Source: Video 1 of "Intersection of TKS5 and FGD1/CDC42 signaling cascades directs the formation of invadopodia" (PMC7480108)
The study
Invadopodia are actin-rich protrusions of the plasma membrane that invasive cancer cells use to degrade matrix. The authors culture human breast cancer cells on or in fibrillar type I collagen and study two proteins already linked to invadopodia by earlier work: TKS5, a scaffold protein, and FGD1, an activator (exchange factor) of the small GTPase CDC42.

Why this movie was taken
It is the live-cell imaging that accompanies staining of fixed cells. MDA-MB-231 cells expressing FGD1-GFP (green) and TKS5-mCherry (red) were plated on a thin layer of fluorescently visible type I collagen. Left panel ("Merge"): FGD1 green, TKS5 red, collagen gray; overlap of green and red looks yellow. Right panel ("Collagen1"): the collagen channel alone, in blue. Two nontransfected cells lie at the upper and lower right corners. Spinning-disk confocal, started 45 min after plating, one image per minute for 45 min (printed clock 0 to 45 min), played at 6 frames/s. Scale bar 10 µm.

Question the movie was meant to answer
Where are TKS5 and FGD1 in a living cell on collagen, how do their distributions change over time, and what happens to the collagen underneath?

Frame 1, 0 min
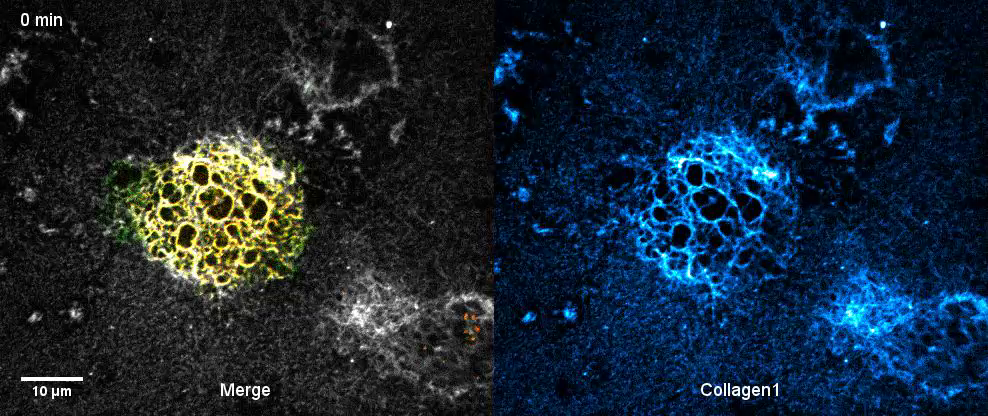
This breast cancer cell is already 45 min into working on its collagen. The fine, felt-like network seen away from cells has been gathered beneath it into thick bundles around open holes, the largest several µm wide. In invasive cells, the scaffold TKS5 gathers invadopodial components at the membrane. FGD1 loads CDC42 with GTP, which through N-WASP switches on Arp2/3 to build branched actin, while the membrane protease MT1-MMP cuts collagen. Actin, MT1-MMP and CDC42 activity are unlabelled here, so the movie tests only where the two proteins sit and how the collagen moves.

TKS5 and FGD1 overlap along the bundles and hole rims across most of the ventral surface, as expected if invadopodia form on fibril contacts and curve along them. Toward the left and lower right margins, FGD1 predominates over TKS5 where bundles are sparse, so it probably also occupies membrane or cytoplasm outside these structures.

The holes could come from proteolysis, from fibrils being pushed or pulled aside, or both; the brighter rims suggest that at least some collagen was displaced and packed. The nontransfected neighbours have also condensed collagen, so remodelling does not require the tagged proteins. Later frames should show whether holes widen with TKS5 and FGD1 on their rims.

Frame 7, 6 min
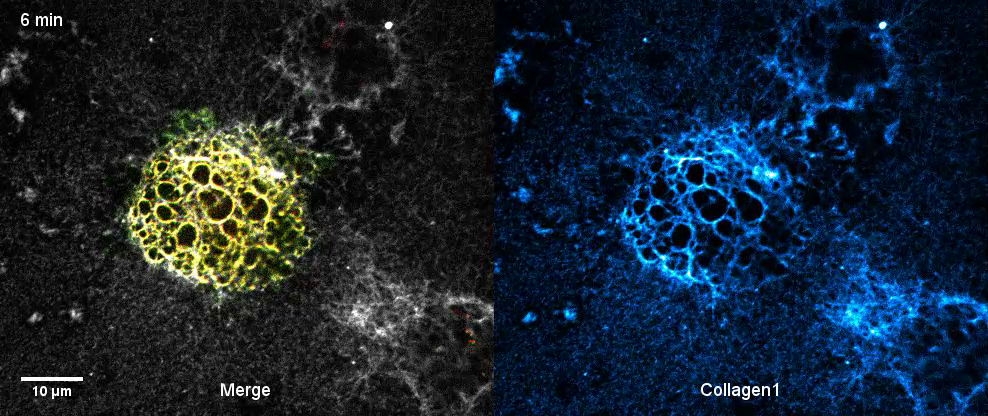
The cell is extending its remodelling into the left side of its footprint, while the large central holes hold nearly the same size and place. Over about 4 min the FGD1-rich, TKS5-poor left lobe draws in, and the loose collagen at its base is gathered into small, rounded rings lined by both proteins. The felt where the lobe lay begins to thin by 5–6 min. Invadopodia have probably assembled on fibrils there and, as their actin grows, bowed them outward into rings; inward traction from the retracting edge could also help, and would draw fibrils out of the gap. Proteolysis need not be the main cause at this speed.

From about 4–5 min the cell pushes out new FGD1-rich lobes at its upper edge, with little TKS5 and no collagen rings under them yet. FGD1 therefore reaches protruding areas that lack TKS5-rich structures, though thicker cytoplasm carrying soluble FGD1-GFP could look the same.

Around the nontransfected neighbours, fibrils spread from the lower one's dense patch. The upper one keeps a bare area about 9 µm wide inside a thick collagen rim, which frays a little on its far side.

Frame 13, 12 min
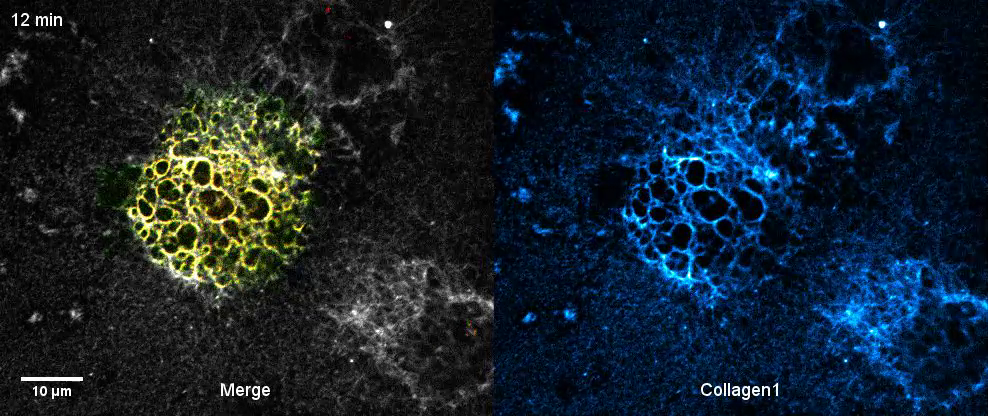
The cell is turning newly covered matrix at its upper edge into an invadopodial network. The FGD1-rich lobes that pushed out there with little TKS5 spread into a broad apron by 8–9 min. By 12 min small rings carrying both proteins lie within it, and the collagen there has opened from felt into a fine mesh. The membrane thus arrives first and paired TKS5–FGD1 structures follow within minutes, probably once fibrils are engaged. FGD1's early presence does not show that it recruits TKS5.

From about 8–9 min the cell also pushes a smooth FGD1-positive, TKS5-poor lobe out to the left, back over the ground its earlier lobe had left. The collagen there had already lost about half its signal, relative to distant matrix, before the new lobe arrived. It keeps fading beneath the lobe and no rings form. Much of this clearing is therefore not caused by the new lobe; fibrils were probably gathered toward the adjacent rings, with further pressing down or digestion possible afterwards. The diffuse GFP could simply be cytoplasmic.

The large central holes barely change, still rimmed by both proteins. The lower nontransfected neighbour spreads its dense collagen patch into a mesh with small openings.

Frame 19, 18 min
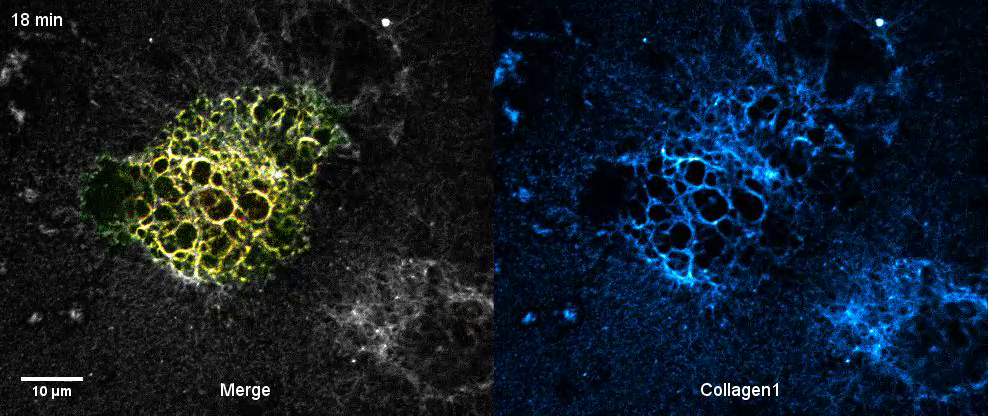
The cell is widening its newest invadopodia into rings while advancing toward its upper right, onto collagen that was already clumped near the upper neighbour at 0 min. From about 14–15 min, the gaps between fibrils and clumps beneath that part of the apron open into rounded holes, some 2–3 µm wide by 18 min, with arcs and rings of TKS5 and FGD1 on their collagen rims. Proteins and fibrils curve together within minutes, strengthening the case that invadopodial actin pushes bundles aside. MT1-MMP cleavage could loosen the fibrils, but this movie cannot show it. FGD1-rich, TKS5-poor membrane again lies ahead of the rings.

The left lobe enlarges, most clearly after 15 min, without TKS5-rich rings forming beneath it. The collagen it newly covers fades over several minutes rather than at once, slowly enough for either displacement or digestion. The collagen-lined rings at its base thin and become less distinct, so the cell may be dismantling contacts there or lifting its membrane out of focus.

The large central holes keep their outlines, although the one nearer the advancing side loses a strand that had crossed it. Their paired rims persist, so sustained TKS5 and FGD1 occupancy does not necessarily mean continued widening.

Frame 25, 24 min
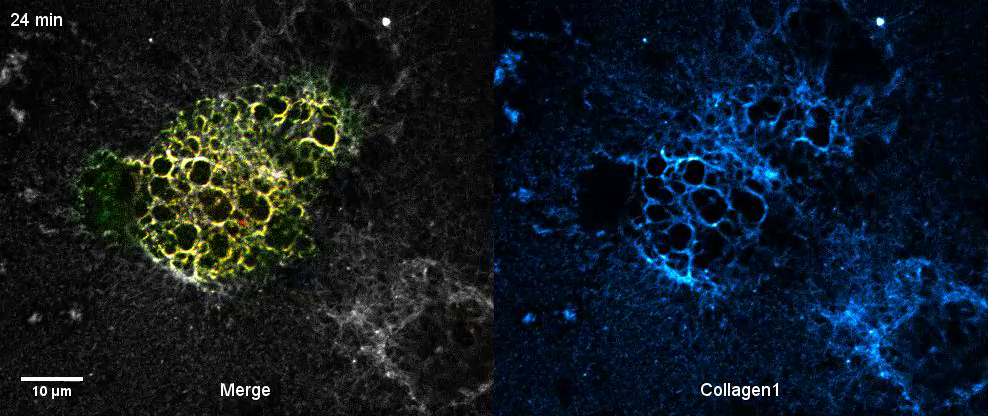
The cell is turning a partial invadopodium at its advancing upper right into an almost complete ring. At 18 min TKS5 and FGD1 formed a bright arc along only one side of a hole there. By about 21 min both proteins reach around to the outer side, and by 24 min they line most of a rounder hole about 4 µm wide. Collagen shows the matching rim, its outer wall formed from a clump that was there before the cell arrived. Probably the actin zone lengthens along the bundle while pushing it outward, though fusion with neighbouring invadopodia could also complete the ring. FGD1-rich, TKS5-poor membrane again moves past it, mainly from 22 min.

Some older upper-left holes open slightly, but the two largest central ones hold. Small TKS5 spots without FGD1 lie in and between them, possibly mCherry in endosomes or lysosomes.

The left lobe still has no rings beneath its centre, but by 22–24 min a thin, faint line of both proteins runs along its inner edge beside the old rings, with a fine collagen strand.

The lower nontransfected neighbour continues to clear its centre, gathering collagen into thicker bundles at its edge.

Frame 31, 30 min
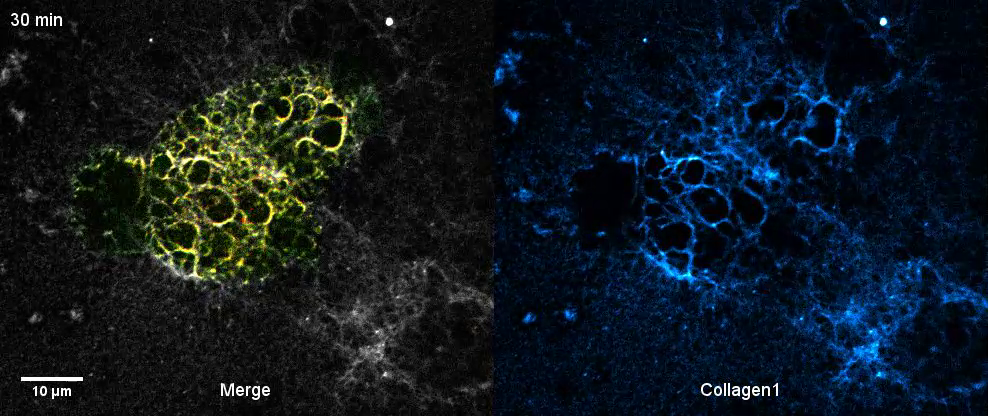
The cell is letting its oldest collagen rings open on the side facing the left lobe. Between about 25 and 28 min their outer collagen walls thin and disappear, leaving short spokes that point into the lobe, and the paired TKS5–FGD1 rims weaken there too. The lower-left hole broadens as neighbouring walls go. MT1-MMP may finally sever stretched fibrils; protease-dependent rupture with recoil is frequent in these cells on collagen (PMC6814785). Mechanical rupture or release out of the confocal slice would look the same here. By 29–30 min a thin arc of collagen carrying both proteins hangs across the upper part of the gap, so the cell is already rebuilding contacts along the lobe's inner edge.

At the upper right, the hole inside the ring grows by about half, from roughly 14 to 22 µm², as two chambers separated by a bar of both proteins. Small paired rings round up beside it. From about 27 min, dim FGD1-positive, TKS5-poor membrane enters the bare area beneath the upper neighbour. That collagen was already missing at 0 min, so this lobe did not clear it.

The large central pair stays stable. The lower nontransfected neighbour packs its collagen into a denser knot while fine fibrils spread toward the transfected cell.

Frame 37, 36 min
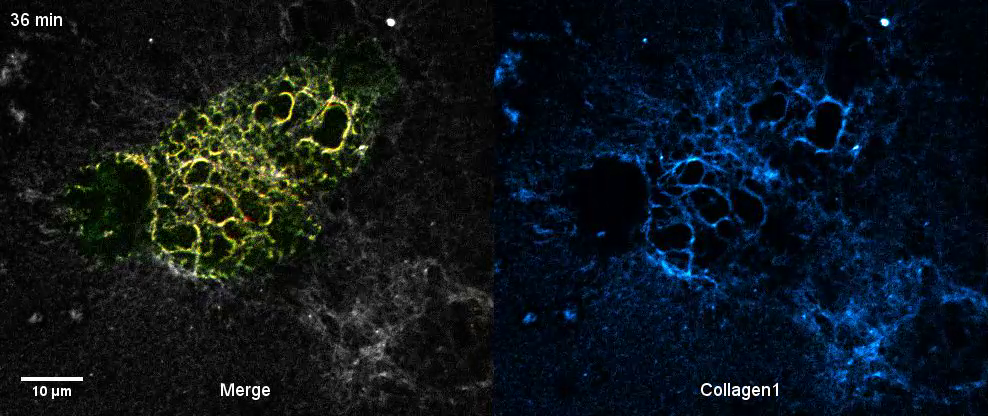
The cell is turning the frayed inner edge of its left lobe into a new remodelling front. From about 31–32 min, the thin paired arc across the upper part of the gap sharpens and lengthens, and the ragged collagen beside it is swept inward. By 35–36 min a smooth, curved rim carrying TKS5 and FGD1 lines most of the edge, and the cleared area grows from about 10 to 13 µm across. The small old rings there are squeezed or absorbed. Invadopodial actin probably re-formed on the loose fibrils and pushed them toward the cell body; recoil of already cut or broken collagen could help. So the lobe can gain paired structures where its membrane meets collagen bundles, while its centre remains FGD1-rich and TKS5-poor.

At the upper right, the cell merges the two chambers of the large ring. The bar of TKS5 and FGD1 between them bows outward and by 36 min lies against the far wall, leaving one hole of about 27 µm². Fusion of neighbouring invadopodia thus helps a ring grow. FGD1-positive membrane extends farther over the neighbour's bare area.

The central pair keeps its size and both proteins stay on its rims, with only a modest dip on one hole that photobleaching of TKS5-mCherry and focus could explain.

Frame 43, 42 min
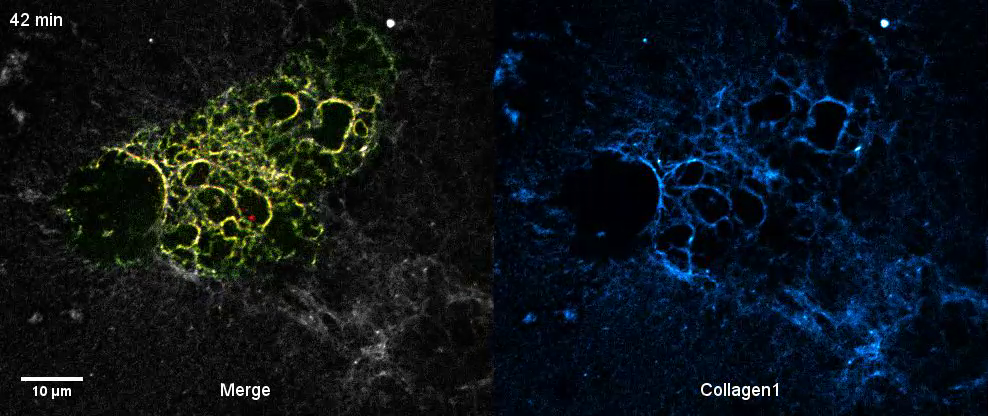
The cell is driving its new invadopodial front inward, pushing the collagen wall at the base of the left lobe into the older network. From 36 to 42 min that wall advances about 1.6 µm, and the cleared area rounds up to about 15 µm across, partly by fading under the lobe's outer edge too. TKS5, FGD1 and collagen concentrate together along its upper and middle rim by 38–39 min and keep moving with it, while the lower rim stays thin. Both proteins sit slightly on the lobe-facing, concave side of the bundle, where branched actin lies in such invadopodia (PMC6814785). Fibrils pack into one thick bundle, and the small openings behind it narrow. Such coordinated movement fits actin-driven pushing better than passive recoil, though tension in bundles converging on the rim may contribute, and proteolysis may soften the network.

At the upper right, the merged ring widens a little further, and small paired rings sharpen beside it. Beyond them, the FGD1-rich lobe fills the bare area that the upper neighbour had at 0 min. From about 40 min a thin line of FGD1, with weaker TKS5, forms along the far collagen edge of that area, so the lobe may be starting to engage fibrils there.

The central pair holds its shape, with clear TKS5 and FGD1 on its rims.

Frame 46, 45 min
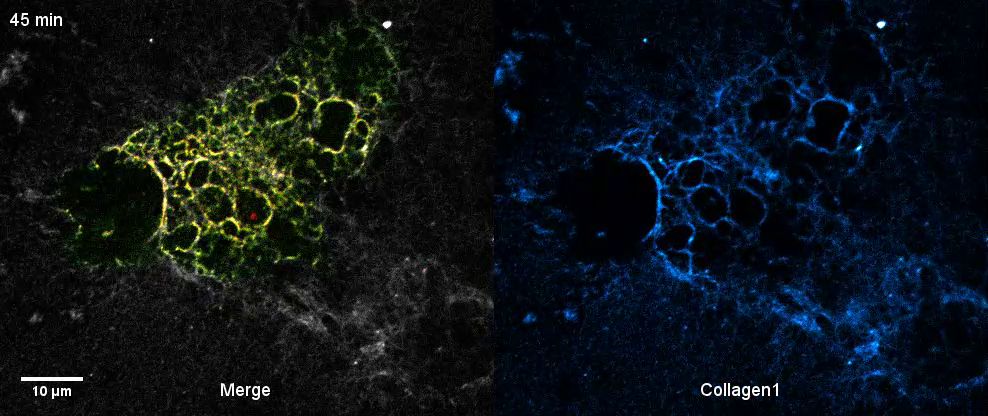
The cell has mostly paused its inward push. The collagen wall at the base of the left lobe stays in place from 42 to 45 min and straightens a little, with TKS5 and FGD1 still along it, while collagen continues to thicken along the wall and a new bundle splays from its lower end into the lobe. Because the wall does not spring back, the fibrils probably remain held under load or have been rearranged for good; three minutes cannot separate these. In these cells, opened pores stay open even after drugs dismantle invadopodia (PMC6814785). The central pair and the large upper-right ring also hold.

At the upper right, the FGD1-rich lobe now covers the bare area that the upper neighbour had at 0 min. Its far collagen edge carries FGD1 with weaker TKS5, and its centre has no rings.

Overall, TKS5 and FGD1 stay together on collagen-lined arcs and rings as these form, grow, fuse, move and stabilize, while FGD1 also occupies advancing areas poor in TKS5. The coordinated outward movement of proteins and fibrils supports pushing by invadopodia. The movie does not show whether either protein is required, or how much proteolysis contributes, and the nontransfected neighbours remodel collagen too.

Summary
This breast cancer cell reorganizes collagen by keeping TKS5 and FGD1 together on fibril bundles that bend, move and are packed into rings. From earlier work, FGD1 activates CDC42 to drive branched actin, and MT1-MMP cuts collagen; neither activity is labelled here. At 0 min the cell already has paired rims around large central holes, which change little in size through 45 min. It then spreads toward the upper right, where FGD1-rich, TKS5-poor membrane arrives first. Small paired rings follow by 12 min, and a one-sided arc at 18 min becomes a nearly complete ring by 24 min. That ring fuses with an adjoining chamber by about 36 min and its hole roughly doubles in area, to about 30 µm² by 42 min. To the left, a lobe returns from about 8 min over collagen that was already thinning. Old collagen walls at its base open at 25–28 min. From about 30 min a new paired front forms and sweeps collagen inward, with the cleared area about 15 µm across by 42 min, then nearly pauses. The initially rounded cell ends with two broad lobes.

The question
TKS5 and FGD1 colocalize on collagen-lined arcs and rings throughout (0, 12, 24, 36 and 45 min), and FGD1 also occupies advancing areas poor in TKS5 (4–45 min). Both proteins follow the rims as these form, grow, fuse and move. Collagen beneath is opened into holes, displaced outward from growing rings and packed into bundles, best seen at the upper right (18–42 min) and along the left wall (31–42 min). Collagen signal also fades to about 40% far from cells, so only dimming beyond this photobleaching counts as clearing. The movie answers clearly where the proteins are and how the collagen rearranges. It answers the mechanism only partly: coordinated movement supports pushing, but actin, force and cleavage are unseen, and neither protein is shown to be required.

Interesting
First, the left lobe lies over cleared collagen without TKS5-rich rings (12–36 min). Clearing began before the lobe returned, and collagen it covered later faded over roughly 10 min. Nearby rings may have gathered the fibrils, or the lobe may press down or digest them. The order is fairly sure, the cause unsure. The upper-right lobe is different: it enters an area beneath the neighbour that was bare at 0 min. Z-stacks with a membrane marker and soluble GFP control, with and without an MT1-MMP inhibitor, would help.

Second, central rings keep their size while retaining both proteins, as newer rings grow. Pushing may be balanced by bundle tension, actin there may have slowed, or the collagen may be permanently set, as when pores stay open after actin is disrupted (PMC6814785). Stability is clear; force balance is a guess. Laser cutting of rims, actin imaging and photobleaching recovery of TKS5 could test it.

Third, TKS5 spots lacking FGD1 lie in and between the central holes (24–45 min). They could be endosomes carrying TKS5 from old invadopodia, or mCherry accumulating in lysosomes. I am unsure, as the untransfected neighbour has similar spots at 0 min, raising autofluorescence. Untransfected controls, lysosome dye and endogenous TKS5 staining would help.

